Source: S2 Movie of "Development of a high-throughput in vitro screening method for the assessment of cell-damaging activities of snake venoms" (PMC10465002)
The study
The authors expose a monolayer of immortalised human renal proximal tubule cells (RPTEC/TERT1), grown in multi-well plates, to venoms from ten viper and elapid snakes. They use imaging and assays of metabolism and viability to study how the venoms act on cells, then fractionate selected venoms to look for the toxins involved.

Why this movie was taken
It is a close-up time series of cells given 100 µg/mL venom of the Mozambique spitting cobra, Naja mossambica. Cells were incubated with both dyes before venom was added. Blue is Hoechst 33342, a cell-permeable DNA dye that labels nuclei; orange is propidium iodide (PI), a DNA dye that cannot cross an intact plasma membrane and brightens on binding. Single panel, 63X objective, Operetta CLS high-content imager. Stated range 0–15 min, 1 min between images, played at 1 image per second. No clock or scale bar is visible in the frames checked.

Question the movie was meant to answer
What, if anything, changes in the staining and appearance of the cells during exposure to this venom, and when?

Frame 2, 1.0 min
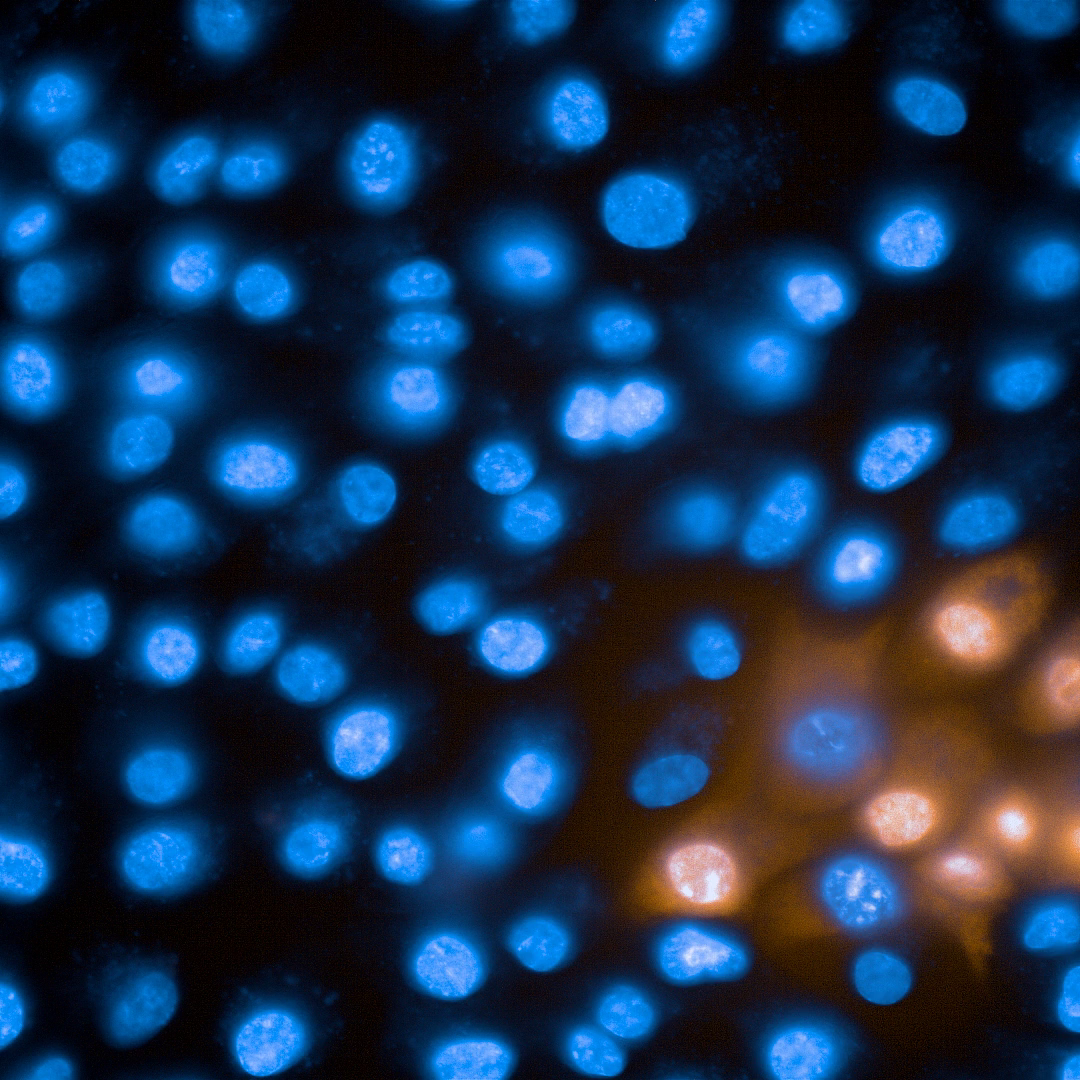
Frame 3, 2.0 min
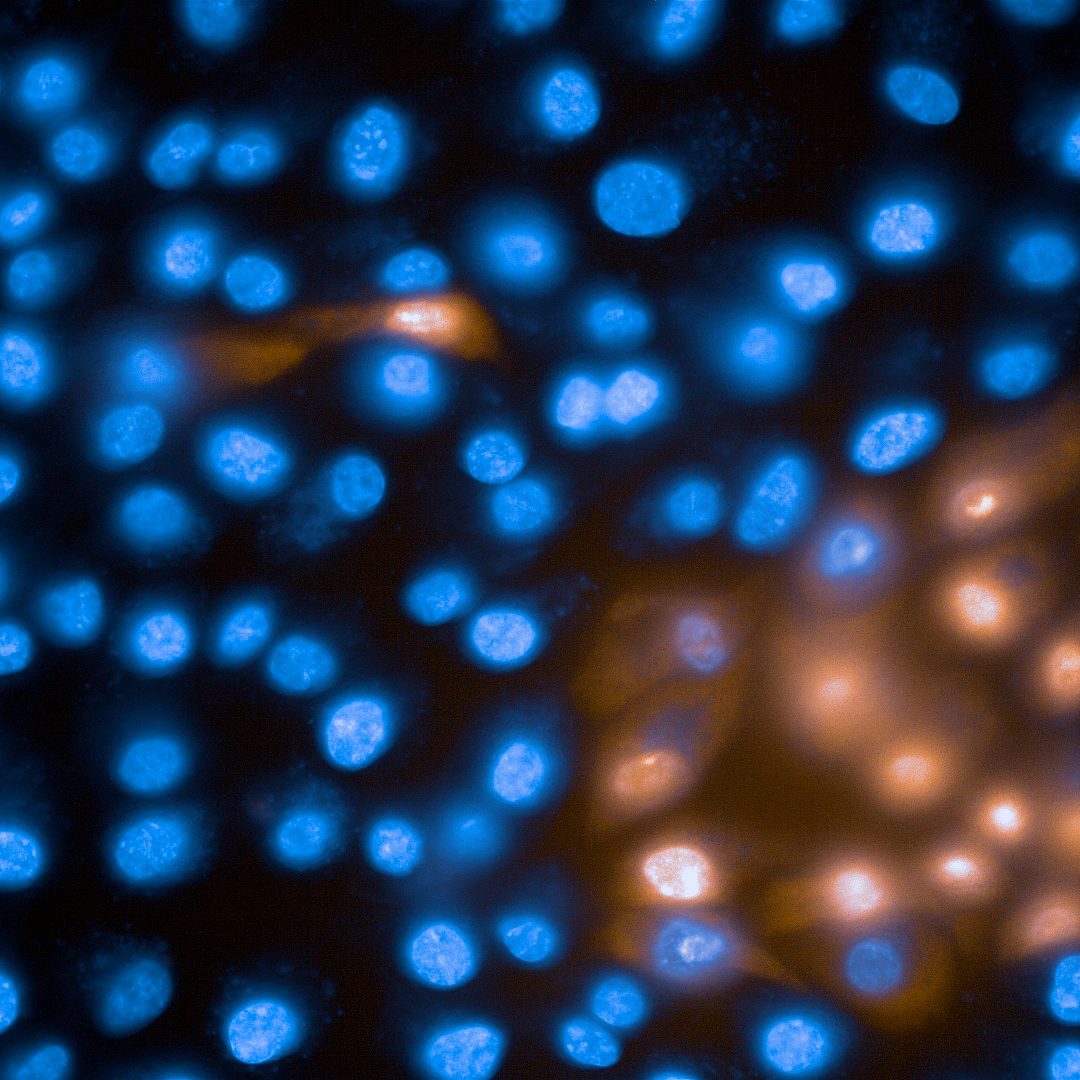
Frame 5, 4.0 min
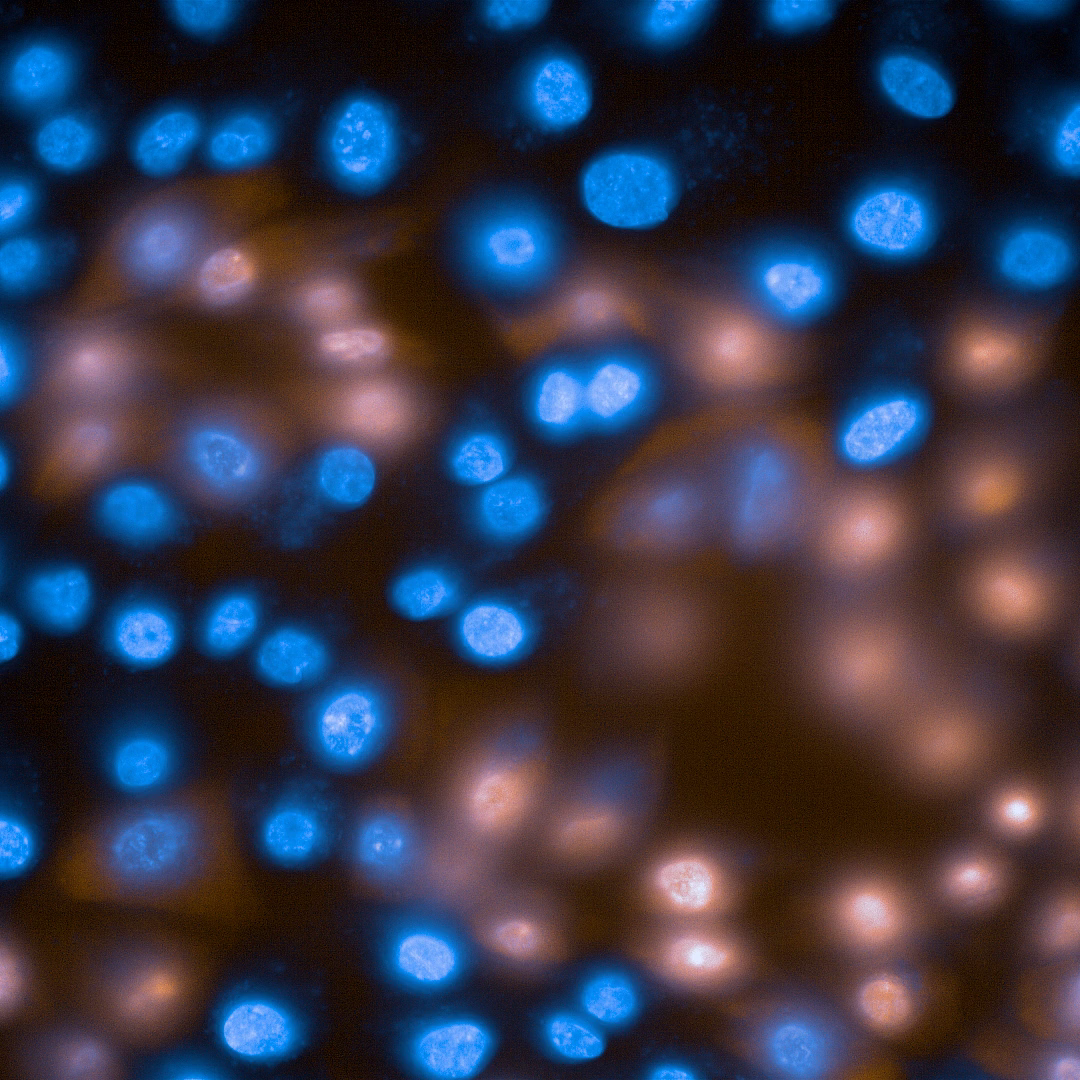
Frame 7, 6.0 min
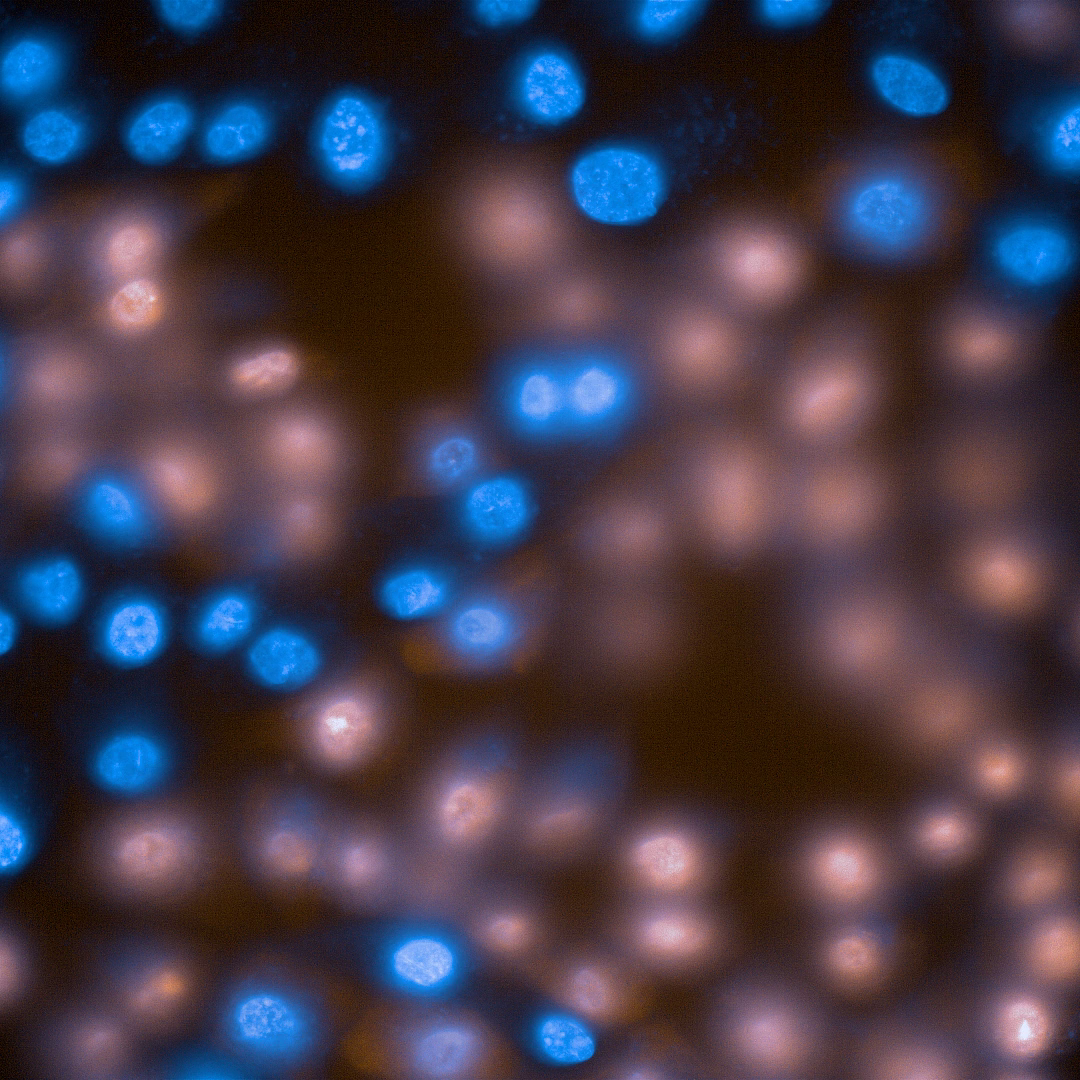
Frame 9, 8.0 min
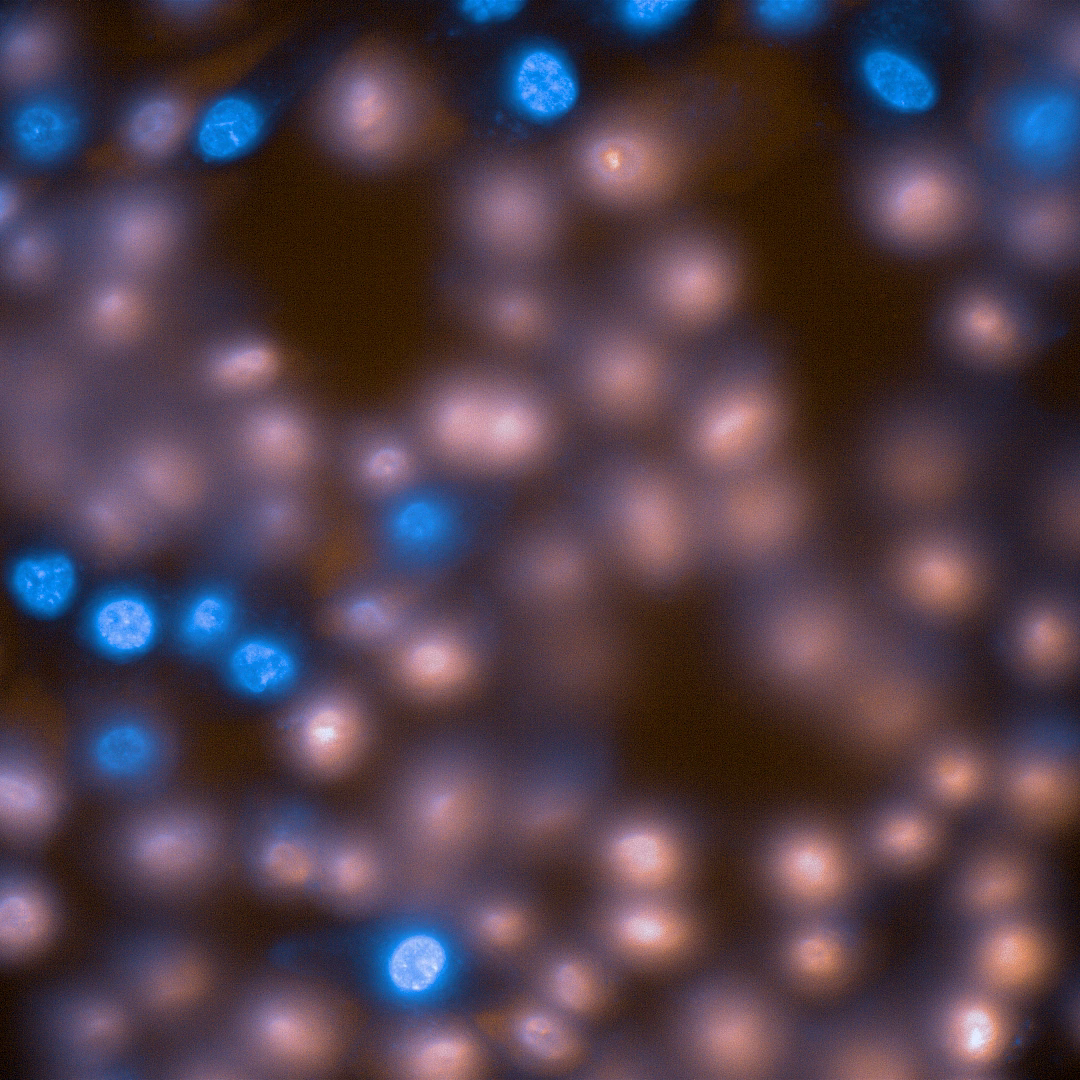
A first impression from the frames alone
Barrier failure spreads from separate foci to adjacent cells, and along one row at about a cell or two per minute. Seen: PI-positive cells appear in patches. The elongated cell that leaks at 2 min is surrounded by leaky neighbours at 3-4 min. A late row of PI-excluding cells fails from its inner end outward between 8 and 10 min. The earlier notes report that neighbours fail closer together in time than chance predicts. Inference: one cell's lysis may sensitise the next, through exposed basolateral membrane, diffusing lysolipids and fatty acids, released calcium or ATP, or mechanical pulling. A freely mixed soluble toxin would not by itself be expected to make patches one cell wide. Uneven venom delivery is the main rival explanation.

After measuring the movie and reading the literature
Cobra-venom damage appears in patches that grow
When a sheet of kidney cells is bathed in spitting-cobra venom, leakiness begins at a few scattered cells and 58 of 69 later failures touch a cell that already failed, but a fixed patchwork of weaker cells could give nearly the same pattern, so true cell-to-cell spread is not shown.

A sheet of kidney epithelial cells bathed in spitting-cobra venom could fail in random order or all at once. In this one field it fails in patches. What the movie cannot show is that one cell's failure causes the next.

I tracked 70 nuclei and recorded when each lost its clean blue Hoechst signal as propidium entered. Leakiness begins in a cell at the lower right, starts again at an elongated cell at 2 min, and at further sites later. Of the 69 failures after the first, 58 touched a tracked cell that had already failed and 11 did not. At 1 and 2 min it was 10 of 14, and no survivor touched one. Neighbours failed 1.82 min apart against 3.25 min in shuffled maps, with the similarity fading over one to two cell spacings, and the effect survives removal of smooth trends. The first front moved at roughly 13 µm/min (scale inferred, radius chosen afterwards).

The first reader's observation is confirmed with limits. Around the elongated cell, timing is mixed. The late row fails in order, but only 4-6 cells are involved and cells above and below fail too, so it may be a surviving island closing.

For the interpretation I simulated a sheet with fixed, spatially correlated weakness and no spread. Rough maps seldom reach 58 adjacent failures (p up to 0.035). Smoother maps often do: p 0.05-0.10 with a linear trend, 0.09-0.24 with a quadratic trend or automatic times. A static patchwork therefore stays open. I still lean to local sensitisation, at about 45%, because small propidium rings enlarge to confluence in the paper's whole-well series (by eye), but growing rings could also come from graded weakness. Intact cells near lesions drift slightly away, not towards them. Exposed basolateral membrane, lipid products, calcium, ATP and tension are all untested.

The paper reports propidium entry within 15 min and calls the monolayer largely unaffected; its Fig 3B and 3D show the patches without comment. Its other movie uses a viper venom that detaches the sheet and cannot test repetition. The nearest paper opened shows contact-dependent spread of ferroptosis (PMC11947162), where cells were triggered selectively; what is left as new is the timing of patchy failure under venom.

The deciding test is to breach one cell by laser at sub-lytic venom and see whether its neighbours fail early, with labelled venom and contact-deficient cells as controls.

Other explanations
1. Fixed patchy susceptibility (domes, stretched or poorly sealed areas, clones), about 35%. For: smooth static maps reproduce neighbour timing (residual p 0.1-0.6) and, under several settings, adjacency too; the paper notes domes in these sheets. Against: rough static maps give fewer adjacent failures (52 against 58) and a weaker first front (rho 0.24-0.44 against 0.88), but that radius was post hoc. Not excluded.
2. Uneven venom delivery, about 15% as sole cause; probably contributes at millimetre scale. For: Fig 3D is denser in part of the well at 3 min; a linear trend explains R2 0.34 here. Against: residual neighbour correlation and short range; small gradients should relax quickly (inference). Flow and binding depletion unmeasured.
3. Mechanical pulling alone, about 4%. Intact cells near lesions move slightly AWAY (mean -0.9 px/frame, 101 cell-frames, p 0.003, non-independent), faster one frame before failure (4.2 against 2.2-2.5 px). No pull towards the lesion; sheet retraction possible.
4. Optical bleed from bright blurred neighbours, about 1%: intact nuclei beside bright ones still read blue; change is permanent.
5. Dye passing between joined cells, low: failed nuclei also blur and lose texture.

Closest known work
Nearest: PMC11947162 (opened, passages): optogenetic ferroptosis spreads to touching cells and is lost without alpha-catenin contacts. Same: lytic death clustered by contact. Differs: started in selected cells, so spread is proven there; here all cells are bathed in toxin and spread is not proven.
PMC11639682 (opened, passages): ferroptotic trigger waves in RPE cells, about 5.5 µm/min over millimetres. Same: fronts in an epithelial sheet. Differs: ROS-driven; crosses gaps were tested there; here about 13 µm/min over about 85 µm.
PMC11087757 (opened, passages): spitting-cobra cytotoxins potentiated by PLA2. Same toxin classes; differs: PI after 24 h, no spatial timing in passages read.
PMC11150252 (abstract only): venoms on vessel chips, delamination; no spread noted.
Left as new: per-cell timing of patchy, growing membrane failure in a venom-bathed sheet.

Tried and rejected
Splice or drift artefact: rejected. Smooth trend up to third order as full explanation: rejected for neighbour timing. Static correlated map as null: rough maps mostly rejected, smooth maps not, so the earlier claim of spread was lowered. Pull towards the lesion: not seen. Late row as independent proof of a front: dropped as such. Tracks after failure not used. Raw Fig 3D wells unavailable, so ring growth is by eye.

